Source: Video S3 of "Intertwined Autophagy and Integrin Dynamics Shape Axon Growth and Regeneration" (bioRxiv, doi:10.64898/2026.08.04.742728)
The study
The authors culture pieces of dorsal root ganglia from adult mice for three days on laminin, film vesicles in the distal axons and growth cones, and compare growing axons with axons that have been cut. They ask how autophagy and the trafficking of integrins (adhesion receptors) relate to axon growth.

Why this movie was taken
It is part of the basic description of growth cones, before any injury or drug experiments. Neurons come from mice expressing LC3B tagged with RFP and EGFP. Here only RFP (red) is imaged for LC3, so autophagosomes and autolysosomes both appear red and cannot be told apart. Live β1 integrin is labelled with a far-red conjugated antibody, apparently shown in cyan (colour assignment inferred from the frames); whitish spots have signal in both channels. Single panel, spinning disk confocal, 63× objective, one frame per second for 2 min; the printed clock runs 0 to 119 s. The length of the scale bar is not stated for the movie.

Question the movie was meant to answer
Where are LC3 and β1 integrin signals in a growth cone, how do they move, and how do they relate to each other in space and time?

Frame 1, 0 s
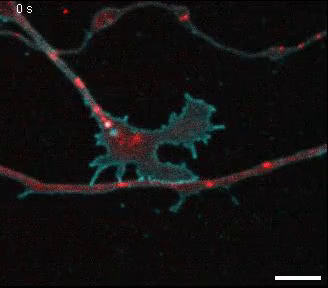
This is the growing tip of an adult sensory axon, which pulls itself over laminin using β1 integrins that link the substrate to actin. Integrins in the membrane are continually internalised, then recycled or degraded. Autophagosomes, known from other neurons to form often in distal axons, enclose cargo, fuse with endosomes and lysosomes, and are carried by dynein toward the cell body. The movie asks whether these two routes meet here. RFP-LC3 marks autophagosomes and autolysosomes alike, plus a cytosolic haze of unlipidated LC3. The antibody, added to live neurons, should mark surface β1 integrin and any taken up since.

The growth cone is spread into two lobes. β1 integrin outlines its edge and filopodia, some of which reach a neighbouring axon, as expected for a membrane receptor poised for adhesion. LC3 is concentrated in the central domain, where organelles normally gather, and in puncta lined up through the neck and axon shaft; the thin lobes hold only faint signal. At the neck, one bright punctum carries both labels, and just distal to it sits an integrin-rich spot with little LC3, probably an endosome. The shared punctum could be an amphisome or autolysosome containing integrin, or two vesicles too close to resolve; whether they travel together will help decide.

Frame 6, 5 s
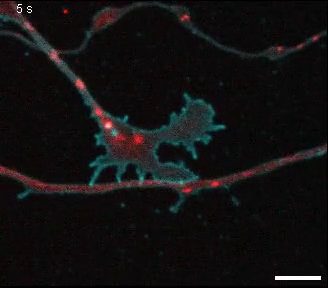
Organelle transport is fast in the neighbouring axon while LC3 vesicles in the growth cone stay nearly in place. In that axon, one LC3 punctum leaves the region below the growth cone and exits along the shaft within about 3 s. Another appears to travel the same way, pass a nearly stationary punctum and stop beside a side protrusion, though the long steps between frames make its identity uncertain. This suggests motor-driven runs on microtubules, but the axon's polarity is not visible, so dynein cannot be assigned.

In the growth cone, the dual-labelled punctum and the integrin-rich spot remain adjacent but distinct at the neck, barely moving, so co-transport is still untested. The punctum looks slightly less integrin-rich, which focus or bleaching could explain. Central LC3 resolves into a more compact punctum, by clustering or by a vesicle entering focus; this need not be new autophagosome formation. β1 integrin still outlines the edge, which has rounded slightly at the distal lobe.

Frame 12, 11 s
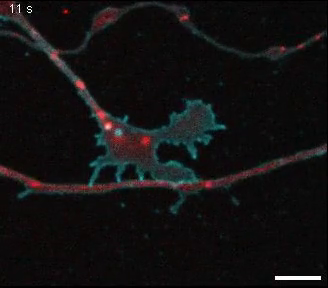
The vesicle populations at the growth cone neck begin to move apart. The integrin-rich spot drifts slowly in the distal direction while the dual-labelled punctum stays put. The two are therefore probably separate organelles, not one fixed pair. The punctum keeps both labels, but without movement co-transport remains untested.

A central LC3 punctum with no obvious integrin enrichment barely moves until about 9 s, then shifts toward the distal lobe, mostly between 10 and 11 s. LC3 vesicles here are thus not committed to leaving toward the cell body; a brief microtubule-based run or cytoplasmic flow could explain the shift. Another LC3 punctum edges down the neck toward the dual-labelled one without merging.

In the neighbouring axon, an LC3 punctum probably runs away from the growth cone between 9 and 11 s, while another moves the same way, pauses, then reverses slightly, as vesicles with opposing motors can do. β1 integrin persists along the edge as one filopodium on the distal lobe shortens.

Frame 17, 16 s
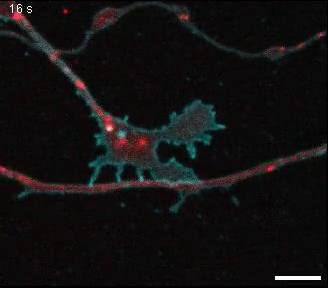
Vesicles at the growth cone neck crowd together without visibly merging. An LC3 punctum slides distally until it almost touches the dual-labelled punctum, yet the two remain resolvable, so this shows proximity, not fusion. The dual-labelled punctum and the integrin-rich spot creep distally too; slow flow or short tethered movements could explain this. Beside the integrin-rich spot, diffuse LC3 sharpens into a punctum at 16 s; a vesicle coming into focus is as likely as local LC3 recruitment.

Along the growth cone's own shaft, a smaller punctum carrying both labels brightens from about 13 s and moves slowly distally. Here integrin and LC3 do travel together, either in one organelle or in two attached vesicles. In the neighbouring axon, the LC3 punctum that had stepped back now runs on in that reversed direction, opposite to the earlier exits, slows around 13–14 s, then speeds up again, consistent with opposing motors engaged intermittently. A large LC3-positive body enters the proximal axon bundle heading distally, though which axon carries it is unclear. As a small protrusion on the distal lobe retracts, integrin-rich membrane of the contacting lobe begins to spread along the neighbouring axon.

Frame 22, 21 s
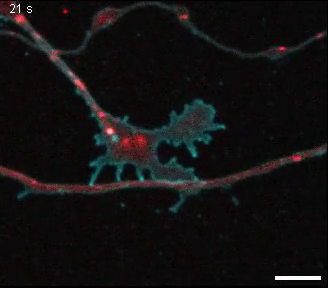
The vesicles at the growth cone neck swap neighbours. The integrin-rich spot reverses its distal drift and returns by 20 s to nearly touch the dual-labelled punctum, which creeps distally and keeps both labels. They remain resolvable, so this is renewed contact without evidence of fusion. Their opposing movements argue against one uniform flow carrying both. The LC3 punctum that had pressed against the dual-labelled one backs up the neck, mainly between 20 and 21 s, ending that encounter without visible merging. The LC3 punctum beside the integrin-rich spot separates from it and joins the central LC3 cluster, weakening the idea of LC3 recruitment to that probable endosome.

In the shaft, the small dual-labelled punctum keeps moving distally with both labels and closes on a brighter LC3 body, further evidence that the two signals can travel together. In the thin beaded axon, an LC3 punctum moves into a varicosity by about 19 s and becomes indistinguishable from a resident one; fusion or overlap are both possible. In the neighbouring axon, an LC3 punctum advances, steps back around 19 s, then resumes, again suggesting opposing motors. The contacting lobe's integrin-rich membrane reaches farther along that axon while the rest of the edge is stable.

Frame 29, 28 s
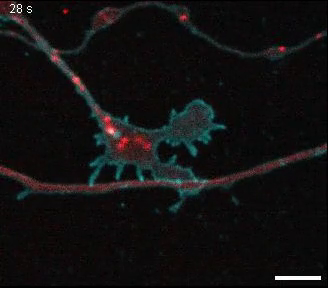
LC3 vesicles and the probable integrin endosome shuttle around the dual-labelled punctum, which stays parked at the neck with both labels. The integrin-rich spot moves distally until about 24 s, then returns to touch the punctum by 28 s. On the other side, an LC3 punctum slides down against it, backs off by 27 s, then jumps back within a second. This repeated contact and separation suggests tethering or opposing motors rather than fusion. The central LC3 cluster lines up near 23–24 s, then regroups into two clumps, again without net export.

In the shaft, the small dual-labelled punctum reaches the brighter LC3 body by 22–24 s and its integrin signal is lost there; overlap, defocus and fusion cannot be separated. In the neighbouring axon, the LC3 punctum leaves the field after 24 s. The large LC3 body in the proximal bundle, earlier heading distally, appears to back toward the cell body and leave by 28 s, though loss of focus could contribute. The distal lobe's edge rounds as small protrusions retract, while integrin-rich membrane at the contact reaches its farthest point along the neighbouring axon and appears on its far side, so the growth cone is probably exploring this axon as a substrate.

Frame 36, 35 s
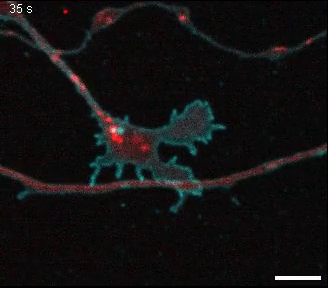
LC3 vesicles from the central domain now converge on the dual-labelled punctum at the growth cone neck. The more proximal of the two central clumps stays in place until about 30 s, compacts, then shifts toward the neck, chiefly between 32 and 35 s, and ends against the punctum. A short motor-driven run or a shared tether could explain this. The clump has no obvious integrin enrichment and remains distinguishable, so this is contact, not demonstrated fusion. The other central clump stays behind and dims, through dispersal or loss of focus.

The punctum keeps both labels and creeps slightly distally. The probable integrin endosome shifts around to its side and resolves more clearly, still without evident LC3, so repeated contact has not visibly mixed their contents.

In the thin beaded axon, an LC3 punctum advances stepwise toward a varicosity, pausing near 32–34 s, while LC3 signal inside elongates, perhaps as two vesicles separate. The growth cone's integrin-rich membrane withdraws slightly along the neighbouring axon, yet on that axon's far side it grows into a small pointed protrusion, so the contact is being remodelled rather than simply released. The distal lobe becomes more angular, without net advance.

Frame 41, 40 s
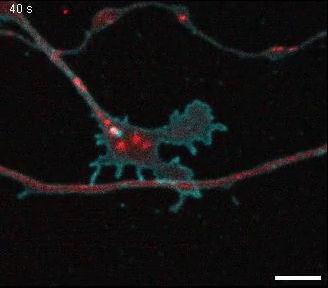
The LC3 clump that had reached the dual-labelled punctum leaves it again, so this contact too ends without visible fusion. The clump parts from the punctum within 1–2 s and moves steadily back into the central domain, still bright and without evident integrin enrichment. Such smooth separation suggests a short motor-driven run or a released tether, and LC3 vesicles are again shuttling locally rather than leaving the growth cone.

A second central LC3 clump brightens from about 37 s beside a neighbouring one. Because it recovers within seconds near where signal had dimmed, focus change or regrouping of existing vesicles is more likely than new autophagosome formation.

The dual-labelled punctum stays parked with both labels. The probable integrin endosome slides around to its distal side and partly overlaps it, looking smaller and dimmer; transfer, overlap and loss of focus cannot be separated.

In the thin beaded axon, the LC3 punctum pauses near 37–38 s, then jumps to the varicosity's edge, still distinct from its resident. The integrin-lined edge shows only minor remodelling.

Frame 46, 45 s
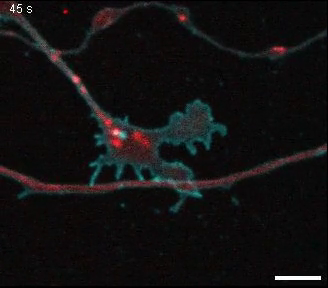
LC3 vesicles in the growth cone keep regrouping locally. The clump that had just left the dual-labelled punctum stays in the central domain for about 2 s, then drifts back and nearly touches it by 45 s. This return favours tethering or opposing motors over a committed run. The other two central clumps draw together within about 1 s into one elongated body whose parts remain distinguishable, so clustering is more likely than fusion.

The probable integrin endosome separates from the dual-labelled punctum, mainly by 42 s, and then sits beside it, bright in integrin and with little LC3. Its apparent shrinkage at 40 s was therefore probably overlap or focus rather than loss of integrin to the punctum, which keeps both labels and creeps distally.

In the axon shaft, the proximal member of an LC3 pair edges toward the cell body while its partner stays nearly still. In the thin beaded axon, the arriving LC3 punctum closes up with the varicosity's resident by 41–42 s; fusion and close packing cannot be separated. The integrin-lined edge changes little.

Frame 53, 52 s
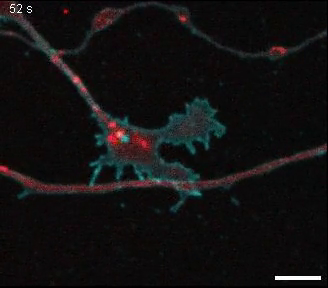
The LC3 vesicles now pack more tightly around the dual-labelled punctum without visibly merging with it. The LC3 clump slides around the punctum from its central-domain side to its flank, mostly after 46 s. The LC3 punctum in the neck backs up briefly near 47 s, then returns and creeps distally. The dual-labelled punctum and the probable integrin endosome inch distally side by side, still distinct. This parallel creep could reflect a shared tether or slow flow, so it is only weak evidence for co-transport. The elongated central LC3 body splits in two by 46 s, supporting clustering over fusion; its parts then close up, and the proximal one dims by 52 s.

The distal lobe's rounded edge becomes spiky with short integrin-lined protrusions, probably driven by actin, without clear net advance. In the thin beaded axon, LC3 in the varicosity becomes crescent-shaped, perhaps packed vesicles or one larger organelle. A bright LC3 punctum enters the neighbouring axon at 52 s.

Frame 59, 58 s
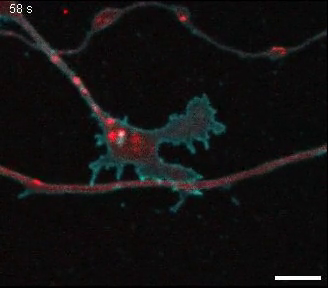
The probable integrin endosome moves around the dual-labelled punctum, while the LC3 clump stays against the punctum's other flank. The endosome remains a separate, integrin-rich spot on the punctum's distal side until about 56 s, then swings beneath it and partly overlaps it by 57–58 s. It now looks paler, as if carrying both signals. LC3 acquisition is possible, but a similar change at 40 s reversed, so overlap is at least as likely and fusion is not shown. The neck LC3 punctum steps back proximally, mainly by 55 s, loosening the earlier packing. The central LC3 clump shifts toward the neck, then dims abruptly at 58 s, probably through defocus or dispersal rather than degradation.

In the neighbouring axon, the newly arrived LC3 punctum advances, stalls from about 53 to 56 s, then runs toward the stretch contacted by the growth cone, consistent with intermittent motor engagement. The distal lobe narrows slightly, with its integrin-lined edge still remodelling without clear net advance.

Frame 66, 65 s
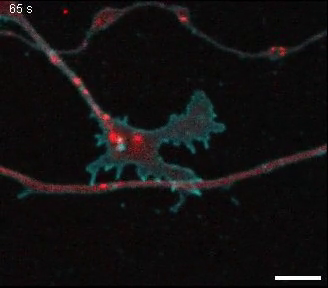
The dual-labelled punctum and the probable integrin endosome now shift together, the clearest parallel movement so far. Between about 60 and 62 s both slide distally along the flank of the LC3 clump, which barely moves. The endosome separates again as an integrin-rich spot, so its paler look at 58 s was probably mostly overlap. A shared tether is plausible; joint export is not seen. The dual-labelled punctum looks smaller beside the clump, through overlap or focus, with no clear fusion. The neck LC3 punctum backs proximally by 62 s, then stalls, while a central LC3 patch sharpens around 65 s.

In the neighbouring axon, the LC3 punctum runs until about 62 s, then nearly stalls close to where a growth cone filopodium touches, perhaps by coincidence. In the thin beaded axon, the LC3 crescent resolves into several spots, favouring packed vesicles over one organelle. The distal lobe's integrin-lined tip becomes smoother and narrower, extending slightly.

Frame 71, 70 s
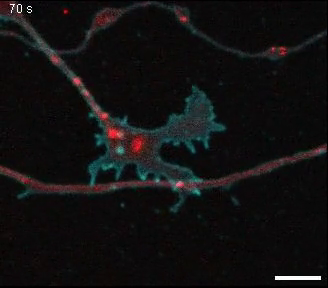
The joint movement of the dual-labelled punctum and the probable integrin endosome breaks down. From about 68 s the endosome inches distally and keeps its strong integrin signal with little LC3, while the punctum shifts back toward the neck beside the LC3 clump. A visible gap opens between them, so their parallel slide at 60–62 s reflected at most a temporary tether, not stable co-transport. The punctum looks smaller and more LC3-dominated by 70 s, but overlap with the clump could explain this without integrin loss or fusion.

The central LC3 patch dims, then elongates and brightens distally at 69–70 s; regrouping or vesicles entering focus are more likely than new autophagosome formation.

In the neighbouring axon, the stalled LC3 punctum restarts by 66 s, slows briefly, then runs beneath the growth cone's contacting lobe, so filopodial contact did not hold it. Its paler look there may come from overlapping integrin-rich membrane. The distal lobe puts out a small integrin-lined protrusion at its tip.

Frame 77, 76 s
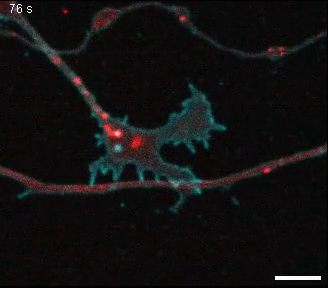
The dual-labelled punctum separates visually from the LC3 clump and still carries both markers. From about 72 s the clump stretches back toward the neck, probably as several vesicles slide apart, while the punctum stays near its distal end and brightens in both labels by 75–76 s. Its weaker look at 70 s was therefore probably overlap or focus, not integrin loss. The probable integrin endosome stays distinct, with little LC3, and drifts only slightly. This again gives proximity without visible mixing. The central LC3 patch fades around 72–73 s, then sharpens again in place, which fits focus change or regrouping better than formation and breakdown.

In the neighbouring axon, the LC3 punctum runs out from under the contacting lobe and slows progressively, most clearly after 74 s. It loses its paler look beyond the lobe, supporting overlap with integrin-rich membrane rather than integrin cargo. The small protrusion at the distal lobe's tip lengthens into a thin, integrin-lined filopodium, while the lobe itself barely advances.

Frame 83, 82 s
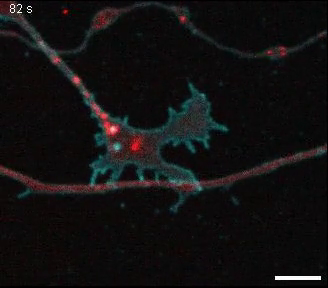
The dual-labelled punctum reverses and moves toward the neck, leaving the probable integrin endosome behind. It first creeps slightly distally, narrowing the gap between them until about 78 s. From 79 s it moves back, fastest after 80 s, and keeps both labels as it settles into the LC3 clump. The endosome hardly moves and still shows little LC3. This further weakens stable co-transport of the two. Within the punctum, integrin and LC3 stay together through a change of direction, which favours one shared organelle or a tightly attached pair, though the move is too short to show export. The clump compacts as the punctum arrives; overlap cannot be told from docking or fusion. The central LC3 body stays put but narrows and looks bilobed, suggesting packed vesicles.

In the neighbouring axon, the LC3 punctum speeds up after 77 s and leaves the field by 82 s, so its slowing was a pause, not arrest. A dimmer LC3 punctum behind it stalls beside a growth cone filopodium at 77–79 s, where the first had paused, then moves on; a local obstacle or coincidence could explain the repeat. A short integrin-lined protrusion grows from the neck-facing side of the distal lobe without net advance.

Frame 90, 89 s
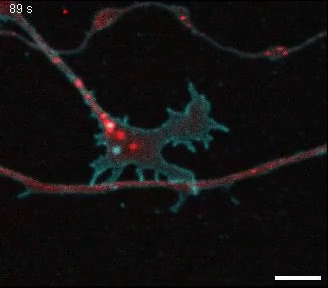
The central LC3 body splits, and one part moves to the dual-labelled punctum at the neck. It stretches neckward at 83–84 s, and by 86 s an LC3 punctum sits against the dual-labelled one while a compact punctum stays behind. This supports packed vesicles rather than one organelle. The arrival shows no evident integrin enrichment and pulls slightly apart again by 89 s, so this looks like another docking or chance contact without demonstrated fusion. Meanwhile the dual-labelled punctum creeps farther into the neck with both labels, keeping its integrin and LC3 together. The probable integrin endosome edges distally with little LC3, again arguing against stable co-transport.

In the neighbouring axon, an LC3 punctum enters at 85 s from the end opposite to where the last bright one left, advances briefly, reverses after 86 s and goes back out the way it came. So vesicles in this axon leave in both directions, and one can turn around within about a second, as opposing motors allow. Another LC3 punctum is visible by 89 s on the far stretch. The integrin-lined edge changes only locally, without net advance.

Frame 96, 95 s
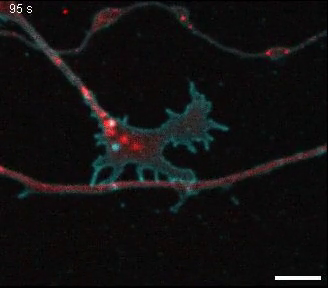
The dual-labelled punctum still holds both markers while the LC3 vesicles around it rearrange. It now resolves more clearly at the neck as LC3 signal beside it separates into distinct bodies, so the earlier compaction was at least partly close packing rather than complete fusion. The LC3 punctum that had docked nearby retreats toward the central domain, ending another contact without visible merging. The probable integrin endosome inches neckward with little LC3, staying separate.

In the axon shaft, the proximal member of the LC3 pair moves distally between 89 and 92 s and closes up with its partner. A faint integrin-rich spot lies just behind it at first and shifts the same way, and by 93–94 s the pair looks paler at its distal side; the spot may have travelled with the LC3 body or passed it.

In the neighbouring axon, an LC3 punctum passes beneath the growth cone by 93–94 s, against the direction of the last long run, then slows sharply beside an integrin-rich filopodial contact. Whether it is the punctum seen on the far stretch is uncertain. Its paler look at 95 s is likely overlap. The contacting lobe's tip rounds, and its crossing over that axon begins to slide back toward the growth cone centre.

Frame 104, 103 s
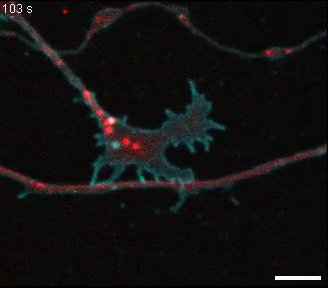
The organelles at the growth cone neck creep slowly toward the axon without exiting. The dual-labelled punctum stays nearly still until about 100 s, then shifts slightly neckward, keeping both markers; the LC3 bodies beside it remain distinguishable. The probable integrin endosome also inches neckward until about 102 s, then slips back slightly, with little LC3. Weak shared flow could explain this better than stable co-transport. Two central LC3 puncta close up until they almost touch at 102 s, then separate within a second, so contact here again did not mean fusion.

In the axon shaft, the LC3 pair compacts into one apparent body; fusion and close packing cannot be separated. A short integrin-lined protrusion emerges beside it by 103 s.

In the neighbouring axon, a newly arrived LC3 punctum runs toward the growth cone contact, slows around 100–102 s, then speeds up, consistent with intermittent motor engagement. It looks paler while slow, probably by overlapping a small integrin-rich spot that it then leaves behind. The punctum that had slowed near the filopodium is gone from there by 96 s; one seen farther along its path at 97 s may be the same vesicle moving on. The contacting lobe's integrin-rich crossing over this axon keeps sliding back toward the growth cone centre.

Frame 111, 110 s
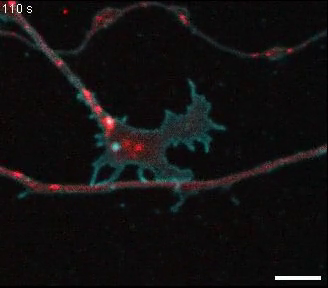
The LC3 bodies packed around the dual-labelled punctum lose their visible separation, the closest this cluster has come to looking merged. Until 106 s an LC3 body sits just distal to the punctum as a distinct spot. By 108 s only a dim tail remains there, continuous with the punctum, which keeps both markers and settles into the cluster. Fusion is possible, but tight packing or defocus is too, and similar compactions have reversed. A neck LC3 punctum edges proximally.

The probable integrin endosome stays in place, separate from this cluster. It looks brighter and paler; focus could explain this, and without clear LC3 enrichment it does not show an LC3 membrane joining it. Both central LC3 puncta dim.

In the proximal bundle, a small punctum with both labels moves distally from about 108 s, though which axon carries it is unclear. In the neighbouring axon, an LC3 punctum apparently backs up at 105 s, runs toward the growth cone contact until 109 s, then steps back, as opposing motors would produce, though identity is uncertain. Another appears behind it at 110 s. In the thin beaded axon, LC3 signal extends out of a varicosity, probably as a vesicle leaves. The contacting lobe's crossing over the neighbouring axon slides back further, while the rest of the edge changes only locally.

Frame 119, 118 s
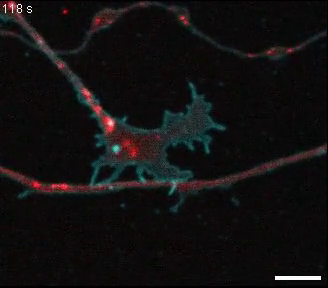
The dual-labelled punctum stays parked at the growth cone neck with both markers, its integrin-rich core off-centre against a bulkier LC3 mass. That fits one vesicle pressed against others or integrin inside a larger LC3 compartment; fusion remains unproven. The probable integrin endosome slips slightly distally and loses its paler look, so its change at 110 s was probably focus rather than LC3 joining it. Over nearly two minutes, neither organelle has been exported. The two central LC3 puncta close into an elongated cluster.

In the neighbouring axon, the leading LC3 punctum creeps toward the growth cone contact until 114 s, then apparently backs up as the follower advances. They blend by 115 s and look like one at 117 s, but an elongated, two-part body is visible at 118 s, favouring close passage over fusion. A third punctum enters behind and runs up quickly. The LC3 signal leaving the thin axon's varicosity separates further, supporting vesicle exit. A short integrin-rich protrusion extends across the neighbouring axon, without net growth cone advance.

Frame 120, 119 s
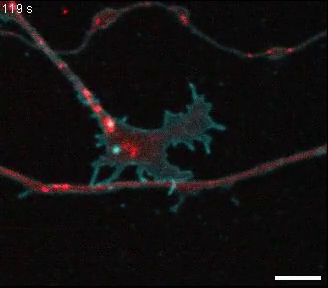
In this last second, a single LC3 vesicle does nearly all the moving. In the neighbouring axon, the trailing LC3 punctum runs toward the growth cone contact and almost reaches the two-part LC3 body ahead, which barely shifts. One vesicle runs while others nearby stall, so motor engagement is probably controlled vesicle by vesicle, although local crowding could also slow the leaders. The three bodies remain distinguishable, so this is close approach, not fusion.

The growth cone is essentially unchanged. The dual-labelled punctum stays at the neck with its integrin-rich core against the LC3 mass, and the probable integrin endosome remains separate with little LC3. Across the two minutes, β1 integrin lined the edge while LC3 vesicles shuttled centrally and at the neck. Integrin and LC3 stayed together in one punctum, consistent with an amphisome or autolysosome, but tightly apposed vesicles are not excluded. Neither export of that punctum nor fusion was demonstrated.

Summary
An adult sensory growth cone holds laminin through surface β1 integrin, while autophagosomes and autolysosomes, both marked by RFP-LC3, gather in its centre and neck. Throughout 0–119 s, β1 integrin lined the edge and filopodia. The contacting lobe spread along the neighbouring axon until about 27 s and later drew its crossing back, while the distal lobe grew a filopodium, without clear net advance. Central LC3 vesicles shuttled locally, clustering and separating repeatedly (35–40, 46, 83–89 s). One punctum with both markers started at the neck, crept distally by 58 s, moved with an integrin-rich, LC3-poor spot at 60–62 s, then parted from it. It reversed from 79 s and ended near its starting place, still carrying both markers. The integrin-rich spot, probably an endosome, ended deeper in the growth cone. A smaller dual-labelled punctum moved distally along the shaft (13–21 s). In the neighbouring axon, LC3 puncta ran farther and faster, in both directions: some exited at one end (3, 87 s), others at the opposite end (24, 82 s). They also paused and reversed, probably through opposing motors engaged intermittently. The shuttling growth cone vesicles were perhaps tethered or pulled by opposing motors.

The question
The movie answers this partly. Location is clear: LC3 vesicles occupy the central domain, neck and axon, whereas β1 integrin lies mainly at the edge and filopodia (0–119 s). Movement is also clear: LC3 vesicles shuttle locally in the growth cone and travel farther, both ways, in the neighbouring axon. The two signals coincide persistently in one neck punctum (0, 28, 58, 89, 119 s), including through its reversal at 79–82 s, and move together in a small shaft punctum at 13–21 s. That favours integrin in or on some LC3 organelles, as TrkB is carried in amphisomes of other neurons (PMC6884526), but tightly attached vesicles remain possible. The integrin-rich endosome mostly lacks LC3 (89, 119 s), so overlap is selective. Fusion, degradation and export of the dual-labelled neck punctum were not shown.

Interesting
LC3 vesicles repeatedly touched the dual-labelled punctum and then separated (16–21, 35–40, 86–95 s). Contact may be regulated by tethers, with fusion rare; crowding is an alternative. I am confident of the contacts, not the mechanism. Faster super-resolution imaging with a lysosomal marker, before and after blocking SNAREs, could test this.

In the thin beaded axon, LC3 puncta entered a varicosity from one side (19, 41 s), spread into several spots by 65 s, and one apparently left on the other side by 119 s. Varicosities may be temporary stopping points. I am moderately confident, as identities are uncertain. Photoconverting single vesicles and labelling microtubules could test it.

In the neighbouring axon, three LC3 puncta slowed beside one filopodial contact (62–65, 77–79, 94–95 s). Contact might locally alter transport, but the first two moved on within seconds, and puncta also paused elsewhere, including a pile-up short of the contact (110–118 s), so confidence is low. Comparing pause rates at contacted and uncontacted stretches, and after removing the growth cone, would test it.

